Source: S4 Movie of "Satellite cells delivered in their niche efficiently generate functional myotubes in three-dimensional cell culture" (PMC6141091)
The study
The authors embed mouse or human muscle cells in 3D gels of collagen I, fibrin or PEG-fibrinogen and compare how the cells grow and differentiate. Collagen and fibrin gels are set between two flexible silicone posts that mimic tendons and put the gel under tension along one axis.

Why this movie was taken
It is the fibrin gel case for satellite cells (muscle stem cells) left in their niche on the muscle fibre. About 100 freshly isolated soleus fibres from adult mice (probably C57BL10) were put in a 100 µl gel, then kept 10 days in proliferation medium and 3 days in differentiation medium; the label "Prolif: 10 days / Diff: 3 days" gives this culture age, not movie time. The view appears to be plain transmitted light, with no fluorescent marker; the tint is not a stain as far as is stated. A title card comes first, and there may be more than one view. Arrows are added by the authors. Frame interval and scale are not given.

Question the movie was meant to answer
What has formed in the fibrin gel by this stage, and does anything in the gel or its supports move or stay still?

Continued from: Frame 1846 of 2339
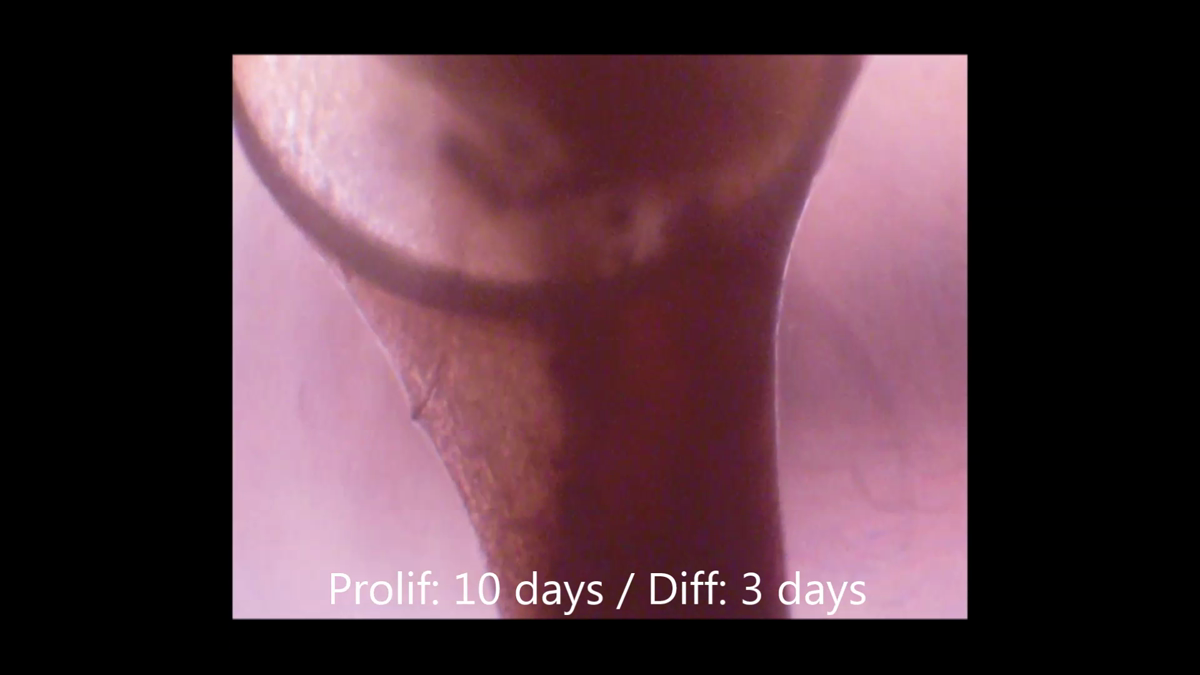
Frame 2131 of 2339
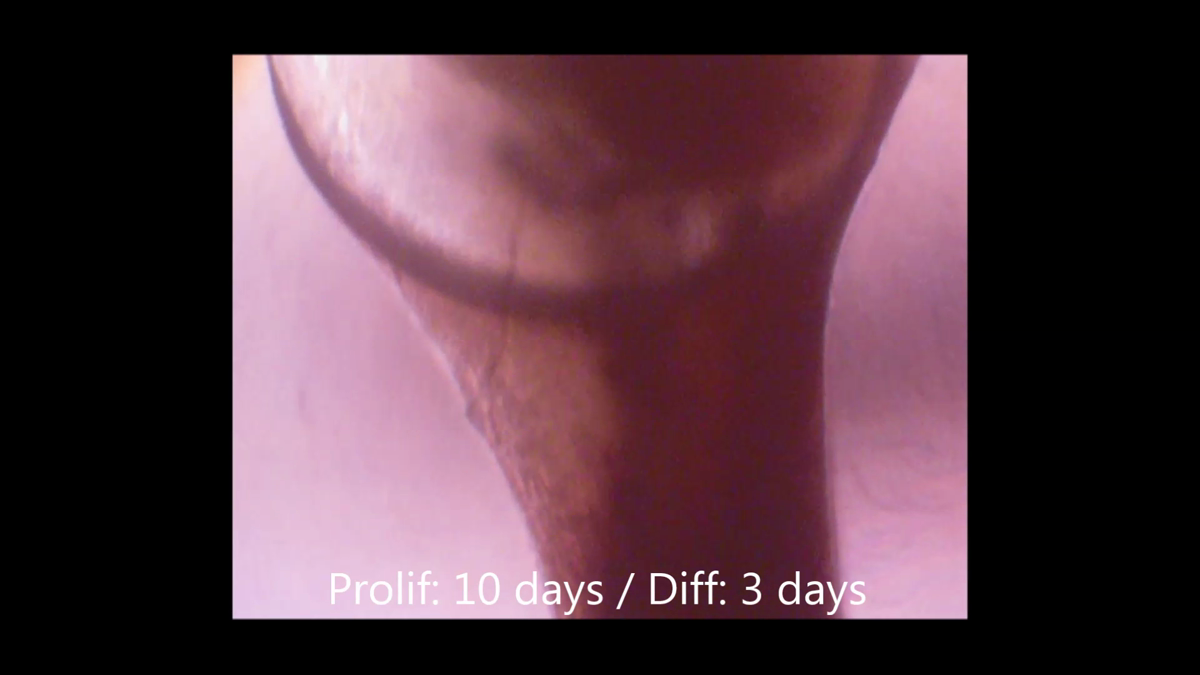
The muscle construct tugs on its anchorage throughout this interval. The rim moves along the band and back more than ten times, with the notch following by about four-fifths as much and the lower wedge by about two-thirds. Because the displacement shrinks with distance from the rim, the tissue between rim and wedge is being shortened and released, which no rigid movement of the dish can do. Myotubes in the band are therefore probably bending the presumed post, and some pulls are held before they release, as if several cells overlapped in time.

A separate, stepwise sideways shift carries the rim, pale spot, notch and both free edges equally, then drifts partly back. Axially aligned myotubes would not pull crosswise without strain, so someone repositioned the dish. Faint marks in the surrounding field stay put during this move, so they lie in the optics; their stillness excludes camera shake only, and it is the gradient along the tissue that argues for contraction.

Later, the notch blurs and a thin strand sharpens from the wedge across the rim into the bulb. This is most likely refocusing, not new growth, and suggests layered tissue running over or under the post edge.

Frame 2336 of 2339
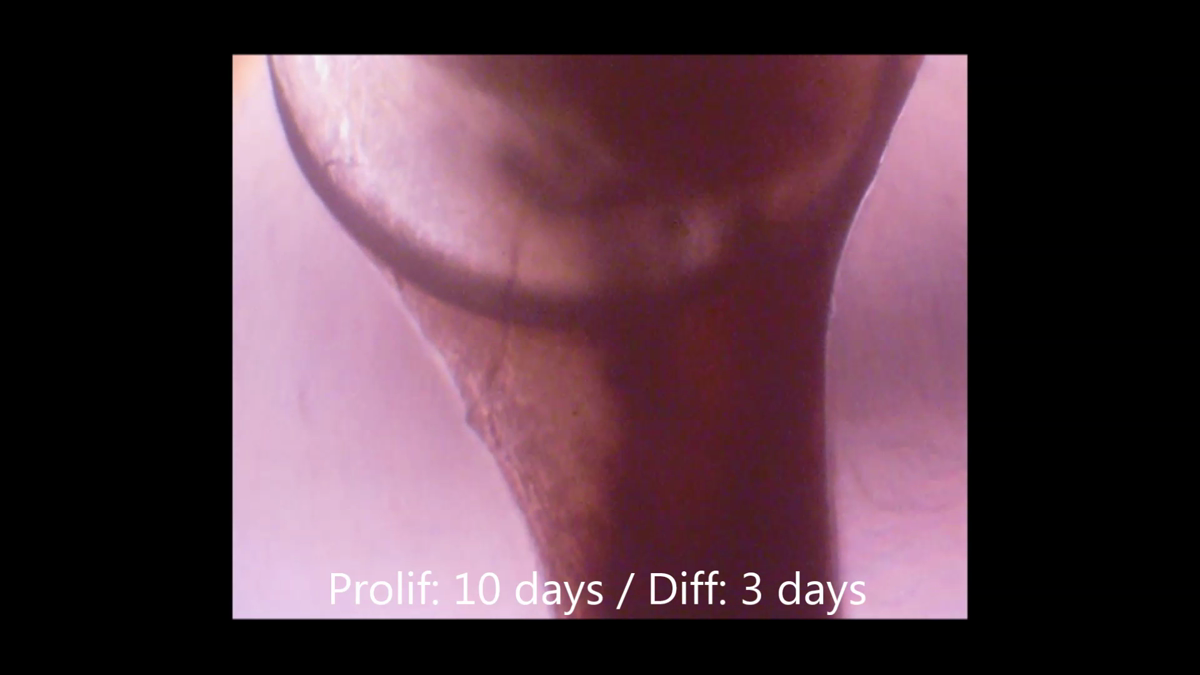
The muscle tissue is twitching against its anchorage. The rim over the presumed post moves along the band and back about fourteen times in this interval, at irregular spacing, over a total range of a few percent of the band's neck width. The motion is axial, and the rim's visible arc and the granular tissue inside it move in step. The notch moves about 85% as far and the lower wedge about 70%, so the tissue between them shortens and lengthens. Repeated, graded, axial displacement is what aligned myotubes would produce as calcium is released and recovered against an elastic support, and focus is steady enough that blur cannot account for it.

The in-step motion means the pulling cells are either activated together or joined by a matrix stiff enough to sum their force; the gel is moved as one tissue, not twitched in isolated spots. The strand across the rim persists, so it is a stable part of the anchorage.

The movie ends with working contractile cells in compacted fibrin around a flexible support. Whether they are all new myotubes or include surviving original fibres is not resolved, since fusion cannot be seen without a marker.

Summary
Satellite cells carried into fibrin on soleus fibres can leave their niche, divide and fuse, and cells pulling on an anchored gel compact it; strained fibrin also aligns myoblasts along the strain (PMC2077807). By this age the culture is one dense band, so most compaction came before filming. The views, joined by dissolves after the title (frame 76), show a streaked band with a crease (96–456), a notched region with axial streaks around a dark core (461–731), an anchorage at a curved rim, probably a post (731–957), another anchorage and its waist (997–1471), the streaked region again (1505–1686) and an anchorage again (1706–2336). The tissue twitches in every main view. The tugs are irregular, mostly brief and small, at most a few percent of the band's width, and they run along the axis except near the first crease, where they are oblique. They differ between neighbouring tissue, which separates them from handling: uniform slides (525–545, 769–781, 873–905, 1521–1533) and a sideways shift (1897–1937). Frame interval is unknown, so rates cannot be given, and counts are minimum values.

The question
What formed is a continuous, compacted, contractile band that narrows to a waist (1301–1471) and flares around a presumed post (1056, 2336), with axial streaks fitting aligned cells (731, 1686). It moves. Tissue near the crease (96–441), beside the core (557–717) and on one side of the streaked region (1533–1673) jerks and returns. The rim is pulled along the band and recoils (813–861, 997–1277, 1713–1817, 1853–2336), so force probably reaches and bends the post. The waist and the paler kinked margin are nearly still. Working sarcomeres and excitation are therefore present, most likely in myotubes, though surviving fibres cannot be excluded and fusion is not resolved. In the authors' companion movie of pre-expanded myoblasts in fibrin alone (S2), the tissue stays still unless the sample is moved. Fibre-delivered cells may mature better here, but that culture was also younger.

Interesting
1. Twitches shrink from the rim toward the waist (997–1471, 2131–2336). The waist may be where pulls from the two ends balance, so its stillness would mean isometric loading, not inactive cells. Confidence in the gradient is high, in the explanation moderate. Fast tracking of both posts at once, with calcium imaging, would test it.

2. Contraction is uneven across the band: the streaked side jerks while the paler, kinked margin hardly moves (1533–1686). That margin could be cell-poor matrix, implying that cells gathered inward or grew unevenly from the embedded fibres. Confidence in the difference is high, in the cause low to moderate. Nuclear, myosin heavy chain and fibrin labelling, with imaging from day 0, would test it.

3. Tissue over a large area moves in step (309–437, 2131–2336). Either the cells fire together or a strong group drags the rest through the fibrin. Confidence in the synchrony is high, in either cause low. Calcium imaging with a gap-junction blocker and a myosin inhibitor would separate electrical from mechanical coupling.

